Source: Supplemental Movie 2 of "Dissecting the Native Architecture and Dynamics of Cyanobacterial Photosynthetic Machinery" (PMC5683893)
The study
The authors examine how photosynthetic complexes are arranged and move in the thylakoid membranes of the cyanobacterium Synechococcus elongatus PCC 7942. They tag photosystem I, photosystem II, cytochrome b6f and ATP synthase with eGFP, one complex per strain, and image live cells.

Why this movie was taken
It is one of four, one per strain, recorded after cells were illuminated with an intense 633-nm laser for 1.5 min; matching movies were made without this treatment. Here the CP47 subunit of photosystem II carries eGFP. Time-lapse confocal imaging with 488-nm excitation; eGFP is detected at 500-520 nm and chlorophyll at 670-720 nm. The single panel appears to be a merge, with eGFP green, chlorophyll red and overlap yellow (colours are not stated for the movie). Recorded for 7 min, shown at 15 frames per second; frame interval and scale are not given.

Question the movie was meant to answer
After red light, where in the cell is the tagged complex, and does its distribution change or stay the same over time, compared with chlorophyll?

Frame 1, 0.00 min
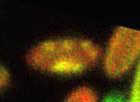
Each rod-shaped Synechococcus cell carries its photosynthetic machinery in thylakoid membranes, which in this species lie as sheets beneath the cell envelope, around a central cytoplasm holding DNA and carboxysomes. In these membranes photosystem II uses light to oxidise water and passes electrons through plastoquinone and cytochrome b6f to photosystem I. Phycobilisomes on the cytoplasmic face absorb light near 633 nm strongly and feed much of it to photosystem II. The eGFP on CP47, a core antenna subunit, should report where photosystem II sits (if the inferred strain is right), while chlorophyll marks thylakoids more generally. In earlier work, intense red light mobilised normally near-static photosystem II, perhaps to aid repair; this recording tests whether the complex redistributes afterward.

Already, the central cell holds photosystem II unevenly: CP47-eGFP is concentrated in a patch along one long side at mid-cell, with three weaker patches along the opposite side, while chlorophyll dominates toward the poles and much of the interior. The patches probably mark membrane zones rich in photosystem II, but one frame cannot show whether red light created them. Neighbours differ: one has more evenly mixed signals, another mostly chlorophyll, and another mainly eGFP-channel signal, perhaps because it has lost pigment.

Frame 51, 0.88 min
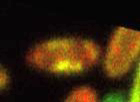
Photosystem II in the central cell appears partly mobile and partly held in place. The large CP47-eGFP patch at mid-cell stays on the same side throughout and keeps nearly the same length, so most of this pool is not spreading through the thylakoid over tens of seconds. It may be confined by crowded protein packing or by the layout of the membrane sheets.

The weaker zones on the opposite side do change. Two of the three patches blur into a nearly continuous band, although two faint crests can still be told apart within it, while the third settles as an arc around the nearby pole. Just inside that arc CP47-eGFP falls by about a tenth while chlorophyll stays level, leaving a region richer in chlorophyll relative to photosystem II. Local diffusion of photosystem II, or movement of the thylakoid sheets that carry it, could produce this; drift of the whole field is less likely because the adjacent rod stays put and keeps its eGFP level.

The adjacent rod keeps its mixed signals; its small chlorophyll-rich spots appear only late and are too close to the frame-to-frame flicker to interpret yet.

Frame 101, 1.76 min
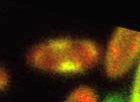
Photosystem II in the central cell is drawing into fewer, more compact zones rather than evening out. The main CP47-eGFP patch begins with a weaker shoulder on the side toward the polar arc; over the interval the two begin to merge, and both the brightest part and the opposite end of the patch move toward the shoulder by about a twentieth of the cell's length while the cell outline stays nearly still. On the opposite side, the band shortens by about a quarter to a single mid-cell patch, leaving chlorophyll-dominated membrane between it and the persistent arc at the nearby pole.

Just inside that arc the chlorophyll signal rises by about 15% while CP47-eGFP stays level. That could mean more pigment there, or a higher fluorescence yield as light energy is used less well.

Free diffusion alone should smooth such differences, so this weakens that explanation for the earlier blurring. Photosystem II may be clustering locally, or moving with thylakoid sheets that shift as a unit. Chlorophyll in the main patch moves the same way, which favours the second.

In the adjacent rod, the chlorophyll-rich spots now rise above flicker while eGFP there stays level, suggesting real local differences in pigment-protein composition or fluorescence yield.

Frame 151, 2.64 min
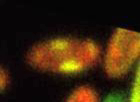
Photosystem II in the central cell has stopped regrouping on the weaker flank, but the main pool is still moving. Its brightest part advances toward the polar arc by another few hundredths of the cell's length. At the end it is leaving, CP47-eGFP falls by about 15%, while at the end nearer the arc it rises by nearly a tenth. The shoulder remains visible early in this interval and is then absorbed. The opposite patch becomes slightly narrower and stays on its site, and the arc keeps its place at the pole.

Phycobilisomes, which diffuse rapidly along thylakoid surfaces (PMC4756276), could cross much of a cell in this time. The lasting contrast here argues that most photosystem II is not spreading freely, probably because crowding, protein associations or separate membrane sheets confine it. The pool's slow, one-directional shift, with chlorophyll moving alongside, suits a membrane region moving or leaving the optical section better than random diffusion. The adjacent rod does not shift, so drift of the field is a poor explanation.

Just inside the arc, chlorophyll fluorescence keeps climbing and now exceeds that of the cell interior. In the adjacent rod, both chlorophyll-rich zones persist, the facing one with somewhat variable contrast.

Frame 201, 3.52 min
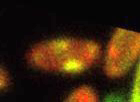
Photosystem II in the central cell keeps its regional layout, but the main pool changes shape most clearly now. The end facing away from the polar arc retreats by about a twentieth of the cell's length, and CP47-eGFP at the site it once occupied falls by about a third within a minute. Chlorophyll there falls too, by roughly a sixth, so photosystem II seems to leave together with other pigmented membrane, while the end nearer the arc barely moves. Thylakoid sheets sliding or tilting out of the optical section could do this; photosystem II drawing into one domain could contribute. The opposite patch flickers from frame to frame but shows no net fading.

Chlorophyll fluorescence just inside the polar arc still exceeds that of the interior, and its earlier climb is slowing.

In the adjacent rod, the chlorophyll-rich zone facing the central cell sharpens early and then stays. During the second half, a further chlorophyll-rich zone begins to brighten at the rod's near tip while CP47-eGFP there stays level. Phycobilisomes uncoupling from the photosystems, reaction centres closing, or more chlorophyll relative to tagged photosystem II could each produce this.

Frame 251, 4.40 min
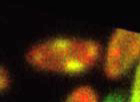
Photosystem II in the central cell still holds its regional layout, and the main pool's retreat has slowed to nearly nothing. The main CP47-eGFP pool, the opposite mid-cell patch and the zone at the nearby pole all stay in place, with chlorophyll-dominated membrane between them. The opposite patch gains slightly in contrast, by under a tenth, so it is not dispersing.

In earlier work, intense red light made about 50–60% of photosystem II mobile and led to its long-range reorganisation in thylakoids (PMC4756276). If that happened here, mobile complexes have not levelled these zones. They may be confined within zones, may exchange without changing the pattern, or may have resettled before recording. The main patch is bright enough that saturation could hide modest exchange.

In the adjacent rod, the facing chlorophyll-rich zone keeps its site and contrast. The zone at the rod's near tip brightens further, by over a tenth in chlorophyll signal, again without a gain in CP47-eGFP. The two signals are therefore separating there because pigment fluorescence rises, not because photosystem II is lost.

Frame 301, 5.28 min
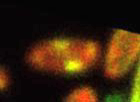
Photosystem II in the central cell keeps its regional layout for another interval of nearly a minute. The main CP47-eGFP pool and the polar zone hold their places, and chlorophyll-rich membrane still separates them. The opposite mid-cell patch dims by no more than about 5% in the second half and broadens slightly, while staying centred on the same site. Chlorophyll dips with it, so a small shift of this membrane through the focal plane is more likely than photosystem II escaping into neighbouring membrane. General eGFP bleaching is unlikely to be the cause, because the adjacent rod keeps its eGFP level.

Just inside the polar arc, chlorophyll fluorescence begins a second rise near the end. CP47-eGFP rises there too, but less in absolute signal, so chlorophyll dominates more strongly.

In the adjacent rod, the chlorophyll-rich zone facing the central cell loses about a third of its contrast midway and ends softer, without moving. The far-side zone persists throughout, and the near-tip zone stays bright. Both cells therefore suggest that local composition or fluorescence state outlasts these fluctuations, with no sign of delayed, cell-wide mixing after the red light.

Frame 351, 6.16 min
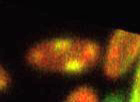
Photosystem II in the central cell remains in the same zones more than six minutes into the recording. The main CP47-eGFP pool creeps slightly farther toward the polar arc and dims a little, but stays on its flank. The opposite patch is essentially unchanged; its frame-to-frame variation is too small to read as dispersal or renewed clustering.

Chlorophyll fluorescence changes more than photosystem II now. Just inside the polar arc it rises by about another twentieth, so the chlorophyll signal forms a nearly continuous band from the pole toward the main pool, whereas CP47-eGFP still shows two separate zones. Rising fluorescence yield from closed photosystem II or poorly coupled phycobilisomes could do this without moving any protein; added pigmented membrane in the optical section is another possibility.

In the adjacent rod, the chlorophyll-rich zone facing the central cell persists as a compact spot, and the separate zone at the near tip brightens. Together they can look like a strip along that flank. The far-side zone also stays in place. CP47-eGFP instead lines the rod's edge fairly evenly, as expected for peripheral thylakoids, so thylakoid geometry alone does not explain the chlorophyll-rich spots.

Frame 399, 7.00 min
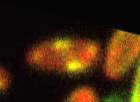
Photosystem II in the central cell ends the recording in the zones it reached during the earlier rearrangements. The main CP47-eGFP pool and the opposite mid-cell patch stay on their flanks, and the polar zone still borders chlorophyll-rich membrane, whose chlorophyll signal remains at its highest.

In the adjacent rod, the facing chlorophyll-rich zone is mostly a compact spot, accompanied by the zone at the near tip, while CP47-eGFP stays evenly along the edge. A local difference in pigment-protein composition or fluorescence yield looks more plausible than thylakoid geometry. The spot's blurring at the very end coincides with a grainier image and is not evidence of mixing.

Over seven minutes, then, tagged photosystem II never evens out, but it does rearrange. Three weak patches become one patch and an arc, and the main pool shortens by nearly half while its peak moves about a seventh of the cell's length toward the arc. Its spread across the cell's width hardly changes, so there is no movement inward toward the cytoplasm. Chlorophyll shares part of the pool's shift but becomes brighter near the pole. Confinement by crowding or membrane layout probably keeps the zones apart, while shifting membrane sheets probably account for part of the rearrangement.

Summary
In Synechococcus, photosystem II sits in thylakoid sheets around the central cytoplasm and starts electron transport toward photosystem I. CP47-eGFP should report its location, if the inferred strain is right. At 0 min, photosystem II in the central cell forms a long, strong pool on one flank at mid-cell and three weaker patches on the other. By 1.76 min the weaker patches have become one mid-cell patch and a polar arc, which persist to 7.00 min. The main pool retreats from the end away from the arc and loses nearly half its length. Its peak shifts toward the arc by roughly a seventh of the cell's length, mostly by 3.52 min, and chlorophyll in the pool moves with it. Chlorophyll fluorescence meanwhile rises by about half just inside the arc. Photosystem II is probably confined by crowding or sheet layout, with shifting sheets causing part of the rearrangement. Whole-field drift is unlikely, since neighbours keep their positions and edge sharpness; a local change in which membrane lies in focus remains possible.

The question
After red light, photosystem II lies in uneven zones: two on opposite flanks near mid-cell and one arc near a pole. Chlorophyll is more widespread and dominates between them. The distribution changes moderately: the weak patches reorganise by 1.76 min, the main pool shortens and shifts until about 3.52 min, and the layout then largely holds. The complex never evens out, and its spread across the cell's width stays nearly constant, so it does not withdraw toward the cytoplasm. In the movie that should be the matching untreated strain, judged by file order, photosystem II lies evenly along the cell and keeps that pattern; an untreated movie of another strain also lacks patches, while two other treated movies show uneven zones. The patches may therefore be linked to red light. The answer remains partial: only one patchy cell is well resolved here, its treated neighbour keeps an even rim of eGFP, and the image is a single merged optical section.

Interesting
First, the main pool shrinks from one end, and its eGFP above the surrounding level falls by about 40%, so it is not simply gathering into a smaller area. Chlorophyll retreats too, but less. A sheet leaving focus, photosystem II leaving the site, or local eGFP loss could explain this; near-saturation could hide gains elsewhere. Confidence in the shift is high, in its cause low. Fast z-stacks and photobleaching at each end would test it.

Second, chlorophyll-rich spots brighten inside the polar arc and in the adjacent rod, including one at the rod's tip after about 3 min, while eGFP in the rod stays level. I suggested pigment-protein composition, and lasting regions of high photosystem I to photosystem II ratio are known in this species (PMC8154081). Photosystem I fluoresces weakly at room temperature, however, and 670–720 nm also collects photosystem II and phycobilisome emission. Poorly coupled phycobilisomes, seen as local bright regions in some cells (PMC8154081), or closed photosystem II explain a rise better. The brightening is fairly certain, its identity not. Lifetime imaging would help.

Third, one neighbour shows almost only eGFP-channel signal, which dims steadily by about a third. Because the adjacent rod's eGFP holds steady, focus drift or general bleaching is unlikely. The cell may be damaged and losing protein or bleaching autofluorescence. Confidence in the cause is low; viability staining and spectra would test this.

